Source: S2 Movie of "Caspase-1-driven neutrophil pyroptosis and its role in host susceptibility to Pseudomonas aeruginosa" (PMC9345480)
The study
The authors infect mouse and human neutrophils with P. aeruginosa strains carrying or lacking particular toxins, and test how the cells respond, including the part played by inflammasomes (protein complexes that activate Caspase-1) and what becomes of the nuclear DNA.

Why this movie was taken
It is one of a pair. Here bone marrow neutrophils from ASC-Citrine mice are infected with PP34 ExoU S142A (written PP34S142 in the caption), in which the toxin ExoU is catalytically inactive, at 2 bacteria per cell; the companion S1 Movie uses the parent strain PP34. Time-lapse fluorescence microscopy, single merged panel. Blue: Hoechst, DNA. Yellow: ASC-Citrine, an inflammasome adaptor protein. Green: WGA, plasma membrane. Red: propidium iodide, a DNA dye that enters only cells with a permeabilised membrane. The printed clock runs from 0 to 540 min; 37 frames, so about 15 min apart if evenly spaced. No scale bar in the frames shown.

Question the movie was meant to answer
How do the DNA, the ASC signal and the plasma membrane of the infected cells behave over 9 h, and where is the DNA relative to the plasma membrane?

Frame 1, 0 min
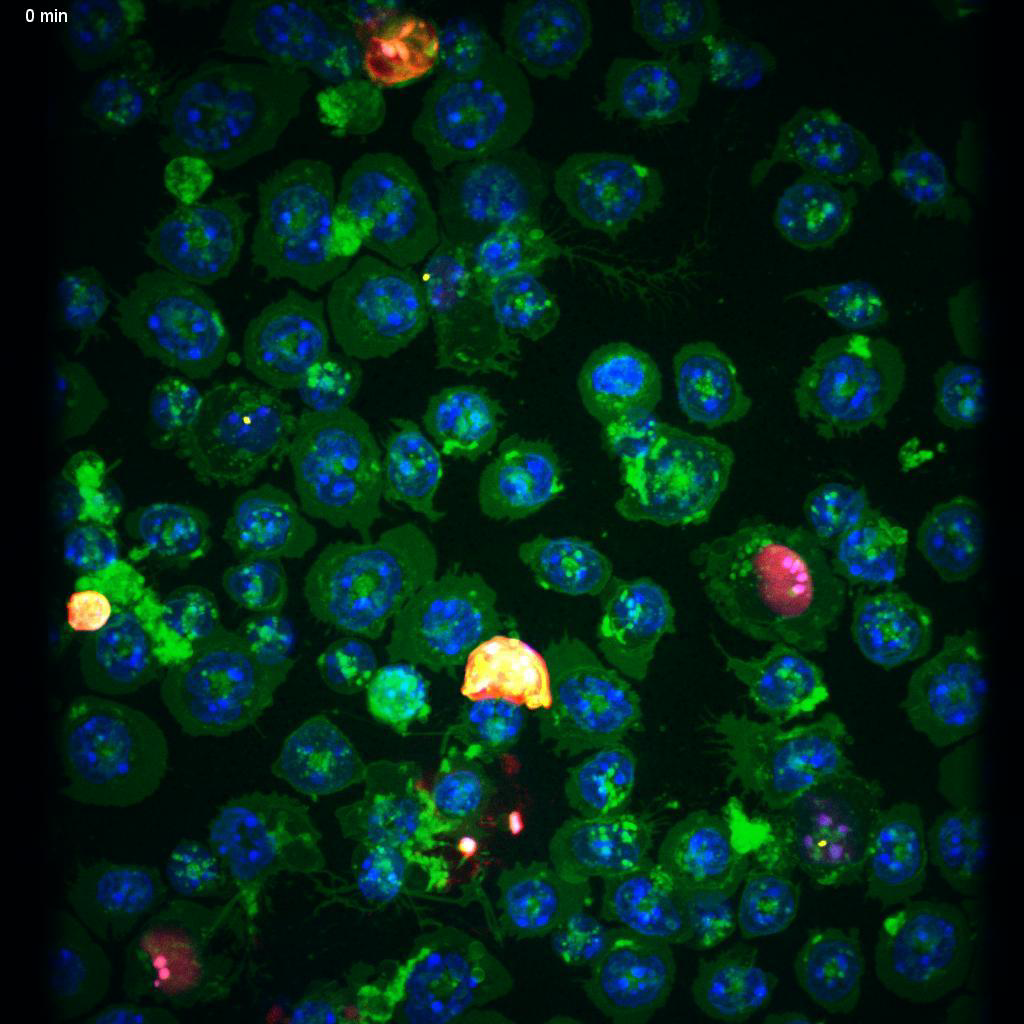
Mouse bone marrow neutrophils are short-lived phagocytes with granules and usually ring-shaped or lobed nuclei. In other work, the type III secretion needle of P. aeruginosa delivers traces of flagellin and needle proteins into host cells, which NAIP-NLRC4 detects. ASC then collapses into a speck that helps activate Caspase-1, and gasdermin D pores permeabilise the membrane. Wild-type ExoU is a phospholipase that lyses cells quickly. With its catalytic site dead, the movie can ask what the host's own response does to the membrane and chromatin, and whether DNA stays inside the cell or escapes, as in NETs.

At time zero most cells exclude propidium iodide and are spread, with compact Hoechst-stained nuclei, distinct heterochromatin foci and diffuse or undetectable ASC. WGA marks continuous cell outlines and internal clusters, often at the nuclear centre, probably Golgi and granule membranes in the hole of a ring nucleus. Many nuclei look rounder than in mature neutrophils, so some cells may be immature or of another type.

A minority is already further along: about three cells carry a single ASC speck, at least one with a weakly propidium-stained nucleus. Two others have strongly stained nuclei still inside WGA-marked cell bodies, so permeability does not yet mean DNA release. The brightest shrunken bodies are probably cells dead before filming.

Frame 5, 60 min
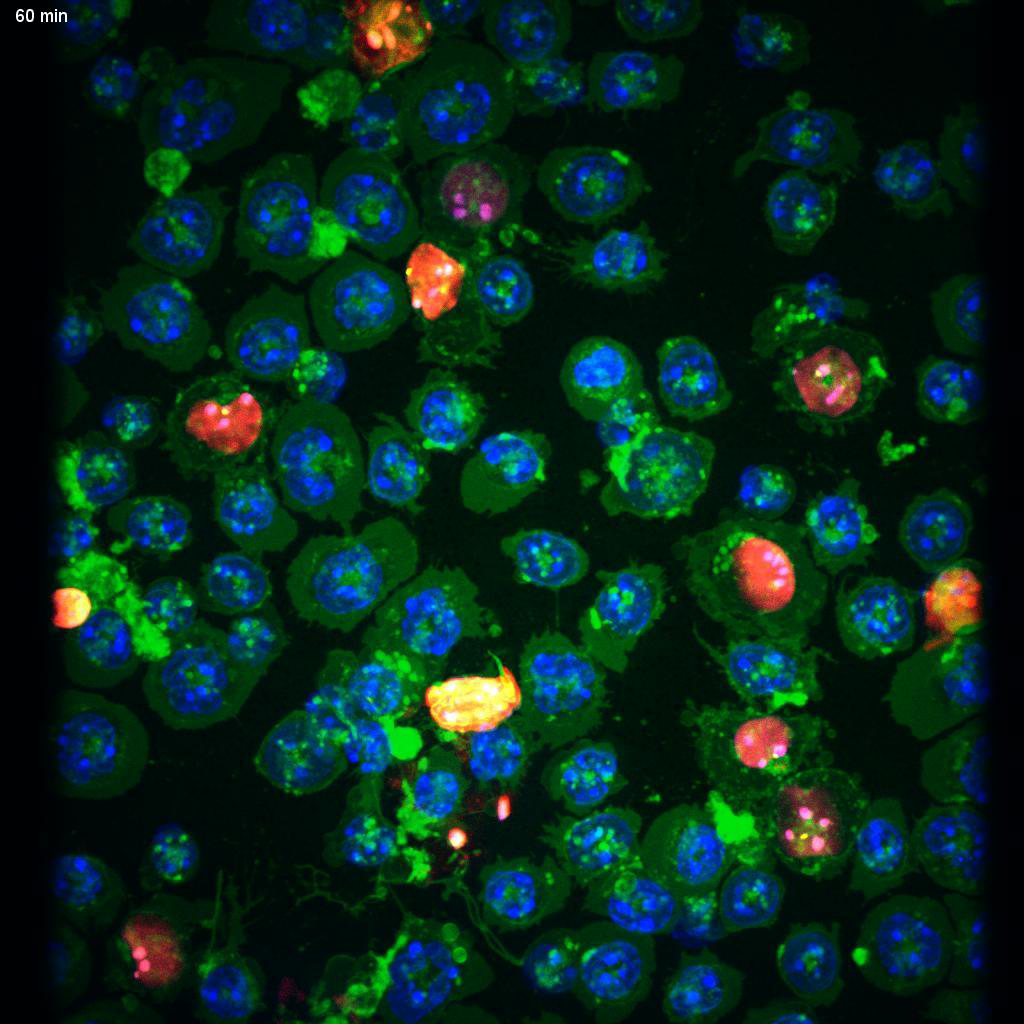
Inflammasome assembly is now being followed by membrane permeabilisation, one cell at a time. All three cells that carried an ASC speck at the start have become propidium-positive. One of them still largely excluded the dye at time zero, was weakly stained at 15 min and strongly stained by 30 to 60 min, so in that cell the speck came first. Two further cells acquired specks and weak nuclear staining together by 45 min, then brightened by 60 min. This graded entry fits gasdermin D pores driven by Caspase-1, though the movie labels neither protein. A third cell took up dye without a clear speck, perhaps because its speck is hidden.

The permeabilised cells lose their diffuse cytoplasmic WGA signal yet keep spread, ragged outlines, while their DNA stays compact within them. Membrane leakage and DNA release are thus separate so far: an hour on, even the two cells permeable from the start retain their nuclei. Most neighbours still exclude propidium, so commitment is asynchronous, probably reflecting uneven bacterial contact at this low dose.

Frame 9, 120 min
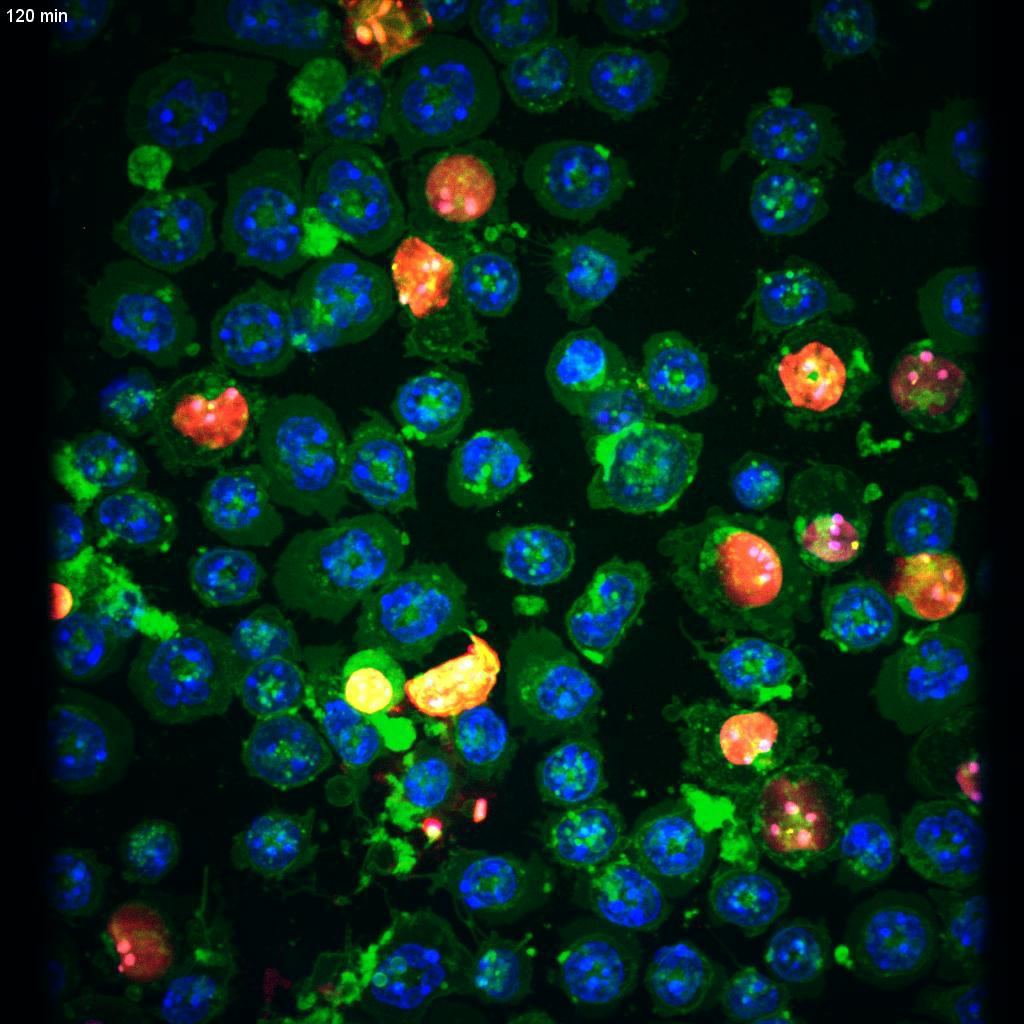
Inflammasome activation keeps recruiting single cells, and some of these cells now balloon. Two cells on one side of the field assembled ASC specks while their nuclei still largely excluded propidium, one by 90 min and the other by 105 min, and each took up the dye within about 15 min. In the second, the WGA-marked membrane had already lifted into a clear, smooth bubble at 105 min, before dye entry, with the nucleus pressed to one side. Water following ions through small gasdermin pores could do this, though gasdermin is not labelled. A third cell, at the field's edge, has a similar bubble and showed bright ASC clumps and weak nuclear staining together by 105 min.

Another death looks different: a rounded cell gained an intensely stained, compact nucleus by 75 min, yet kept strong WGA signal around it and showed no distinct speck, although so bright a nucleus could hide one. It may have died by another route.

In an earlier-permeabilised cell, the weakly stained nucleus brightened and became smoother and rounder, with fainter heterochromatin foci, perhaps early chromatin loosening alongside continued dye entry. Its DNA, like that of the other speck-bearing cells, remains within the WGA-marked outline, with no visible extrusion.

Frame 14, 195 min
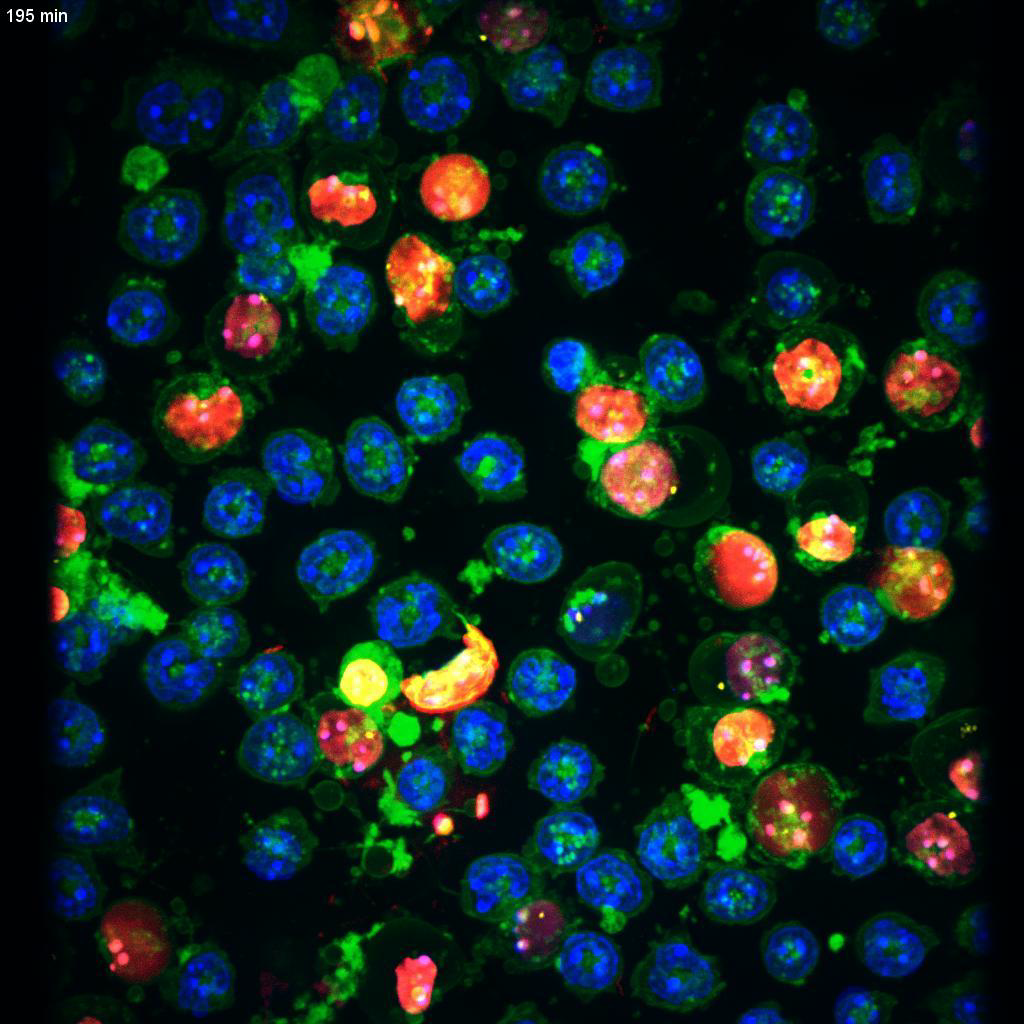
Inflammasome activation is accelerating: at least eight more cells assembled ASC specks in these 75 min, probably as more bacteria reach hosts. The order holds. In one cell the speck appears by 135 min, faint propidium by 150 and strong nuclear staining by 165; most others follow with a similar lag. One elongated cell, with a speck by 180 min, still almost excludes the dye at 195, yet its Hoechst signal has already dimmed and its chromatin pattern blurred, which may reflect early chromatin or nuclear change.

More speck-bearing cells balloon, and in them the DNA stays compact, off to one side of the bubble, with no strands crossing the membrane. An older corpse takes another course: in the lower-right cell that already had a speck and weak staining at the start, the stained DNA area has grown by about a third since 120 min and now fills most of the rounded, WGA-bounded body. Chromatin loosening and loss of the nuclear boundary could explain this.

In two older corpses the ragged cell outline has faded around a compact nucleus, so containment there is less certain. Many unstained neighbours have drawn in their spread margins, perhaps an infection response; the WGA-covered area fell from about 62% to 51% of the field. A few thin propidium-stained rods now lie between cells, probably dead bacteria.

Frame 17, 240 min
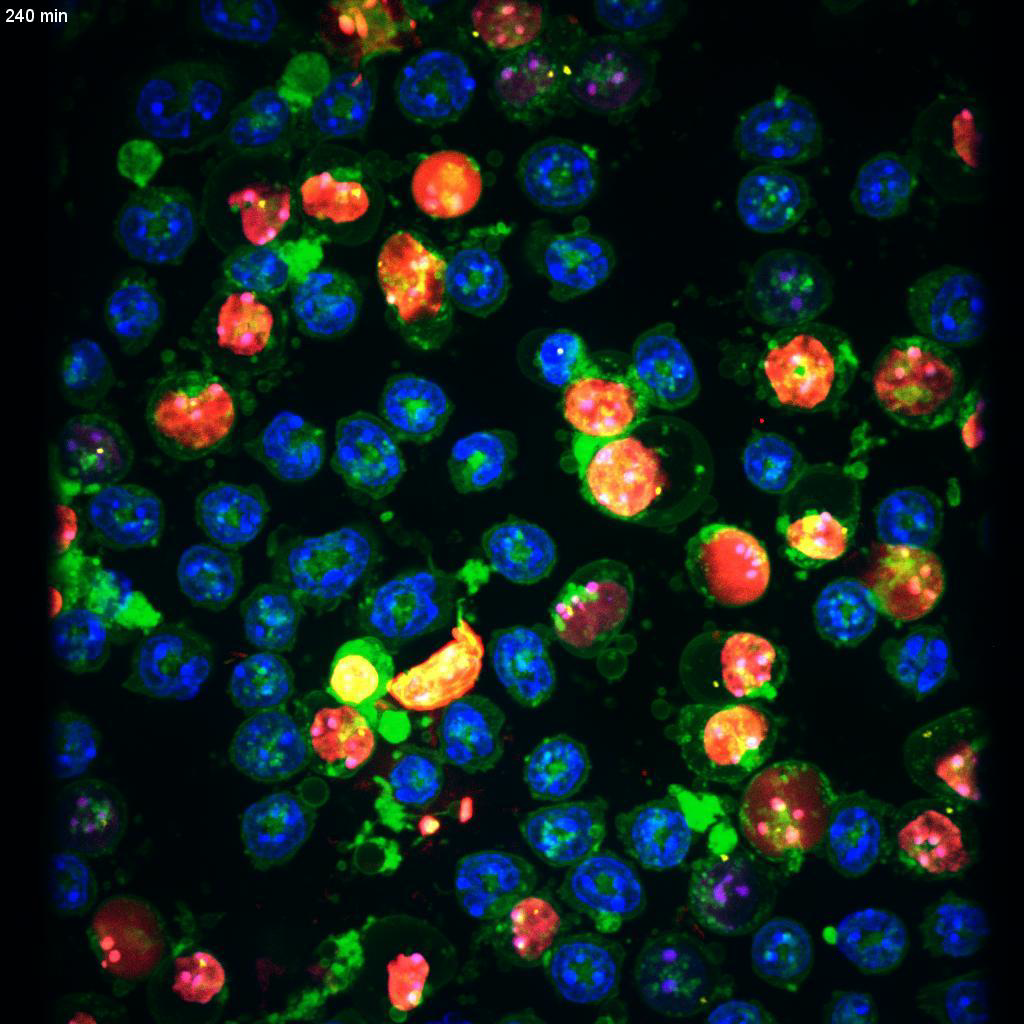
Inflammasome activation keeps spreading: about eight more cells assembled an ASC speck in 45 minutes. In two cells at opposite ends of the field's left half, the speck formed by 210 min, weak nuclear propidium followed at 225, and strong staining at 240. The lag from speck to leak is still about 15 to 30 minutes.

Chromatin and membrane can change before propidium floods the nucleus. In another cell low in the field, a speck was present by 210 min and Hoechst dimmed by 225, with only faint propidium at 240. Chromatin loosening could explain this, though early propidium entry can also weaken Hoechst signal. A compact-nucleated cell beside two dead ones gained a speck at 225 and a thin membrane bubble by 240, while still excluding the dye, suggesting that small pores admit ions and water first.

In the elongated cell, propidium entered from 210 min, and its nucleus is now smooth with bright foci gathered along one edge. Its DNA, like that in ballooned cells, remains inside the WGA-marked membrane.

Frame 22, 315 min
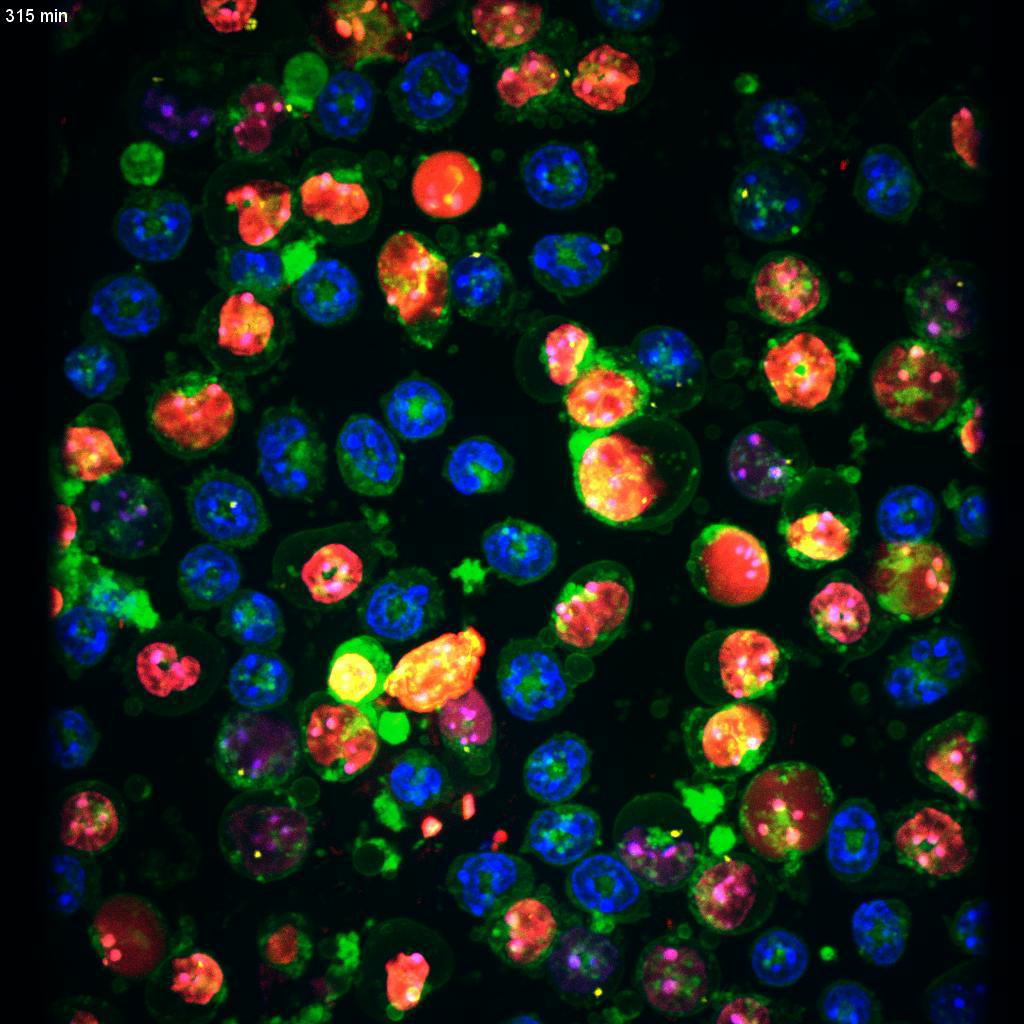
Inflammasome activation is still spreading, with at least a dozen more cells showing an ASC speck in 75 minutes, and two nuclear courses now stand apart. In three cells left of the bright crescent-shaped corpse, specks appear by 255, 270 and 285 min. Hoechst fades and the nuclei blur, two of them while propidium is barely detectable, and all three stain only weakly at 315. Nuclear swelling or chromatin loosening is therefore more likely than displacement of Hoechst by propidium. The slow staining, up to 60 minutes after the speck in one cell, also extends the earlier 15 to 30 minute lag.

By contrast, two nearby cells take up propidium by 285 and stain strongly by 300 to 315, yet keep compact ring or lobed nuclei inside a thin, expanded membrane. Pore number or chromatin processing probably differs between cells.

The ballooned cell beside two dead ones took up dye only by 270, supporting swelling before dye entry. The crescent corpse's DNA has broadened, and its boundary is unclear, but newly permeable cells still show no extrusion.

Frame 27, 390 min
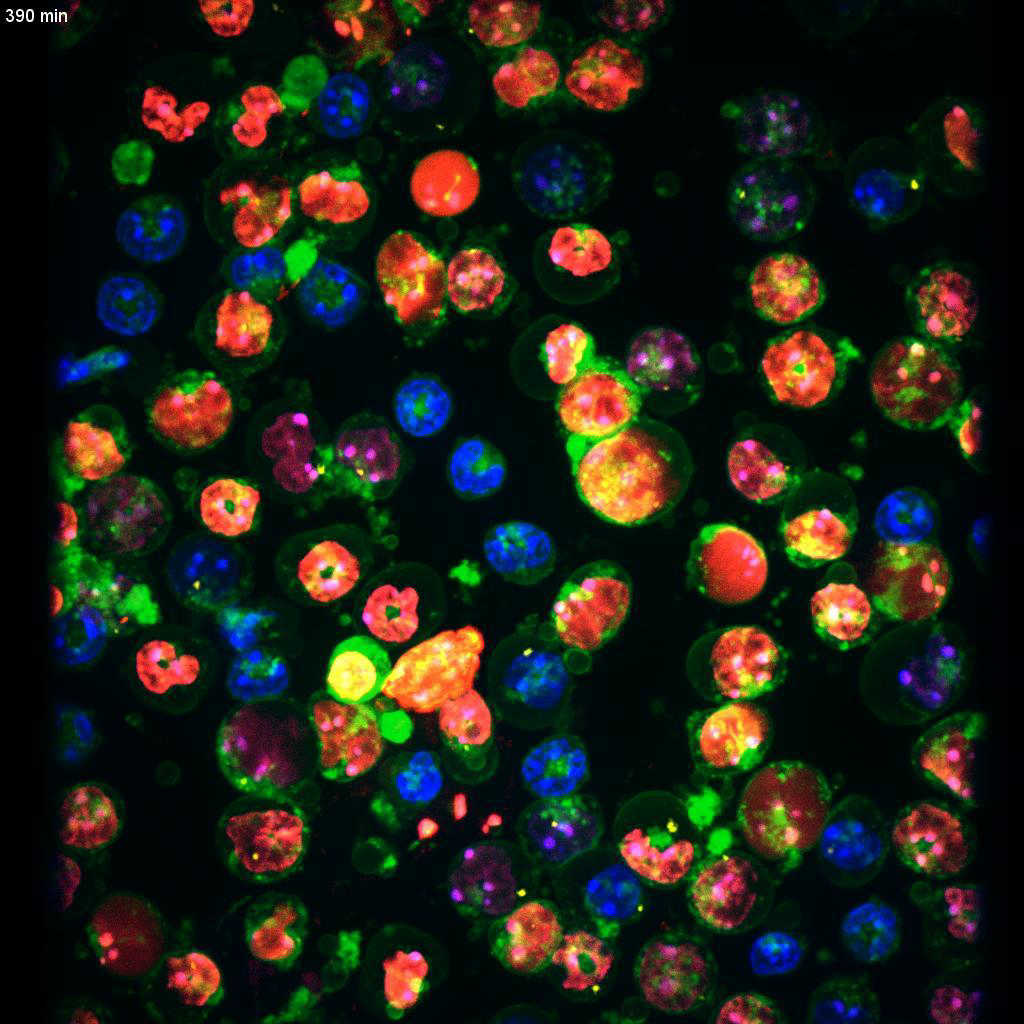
Inflammasome activation continues among the remaining neutrophils, and DNA is spreading inside further dead cells without visibly crossing the plasma membrane. In the large ballooned cell of the dead trio, the propidium-stained DNA, formerly to one side of the bubble, has gained about a quarter in area since 315 min and now fills most of it, still bounded by WGA. The bubble has also narrowed slightly, so filling reflects both expansion of DNA and some retraction of the membrane. Nuclear envelope failure with chromatin loosening could do this, though neither is labelled; in other work, P. aeruginosa-infected neutrophils break down the nuclear membrane and spread DNA into the cytosol, mostly without extrusion (PMC11984736).

Two adjacent cells assembled specks together by 345 min, lost Hoechst intensity by 360 and stained moderately by 390, perhaps after shared bacterial contact. Near the crescent corpse, another cell ballooned at 345, stained by 360 and strongly at 375, yet kept a compact, indented ring nucleus and showed no clear speck.

My two nuclear courses need correcting: of the three fading cells, the lowest now has a strongly stained, sharply textured nucleus, so fading need not lead to lasting decondensation. The middle one's faint DNA stays diffuse, filling most of its cell.

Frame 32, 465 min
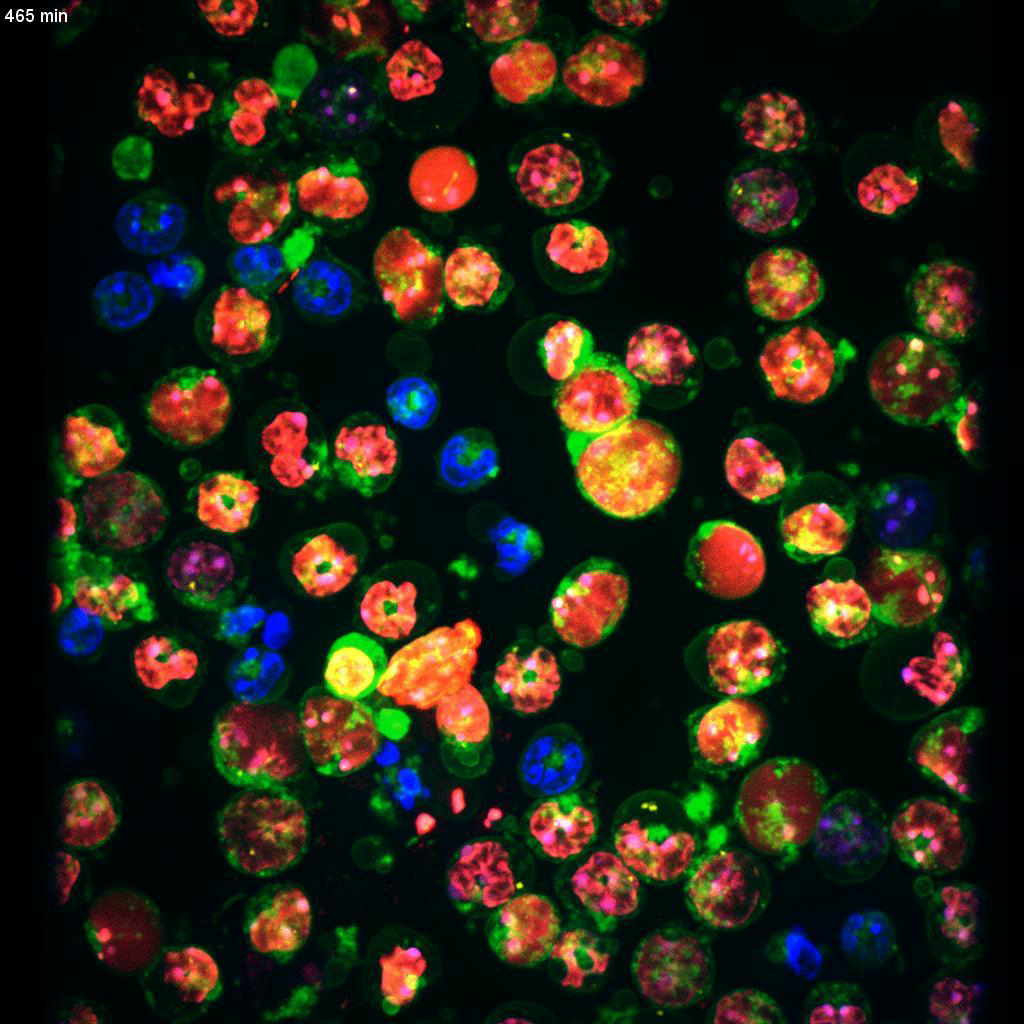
Inflammasome-driven permeabilisation is finishing in most committed cells, and the faded nuclear state now looks largely transient. The cell right of the crescent corpse carried a speck and a blurred Hoechst-stained nucleus at 390 min, stained weakly at 405 and strongly by 435, and now shows a sharply textured ring. The adjacent speck-bearing pair and several other blurred nuclei follow the same course. Early fading therefore probably reflects nuclear swelling or a Hoechst-propidium handover, with chromatin condensing again, rather than steady decondensation. Near the top left, a cell with a speck since about 405-420 still barely admits propidium.

Lasting expansion is slower and comes after leakage. Below the large faint cell at lower left, a folded, stained nucleus became granular and now nearly fills its cell, and the dead trio's balloon is filled with DNA; WGA-marked membrane still bounds both.

Roughly fifteen cells still exclude propidium. Several change shape and some move, so they are evidently live; perhaps they escaped effective bacterial contact.

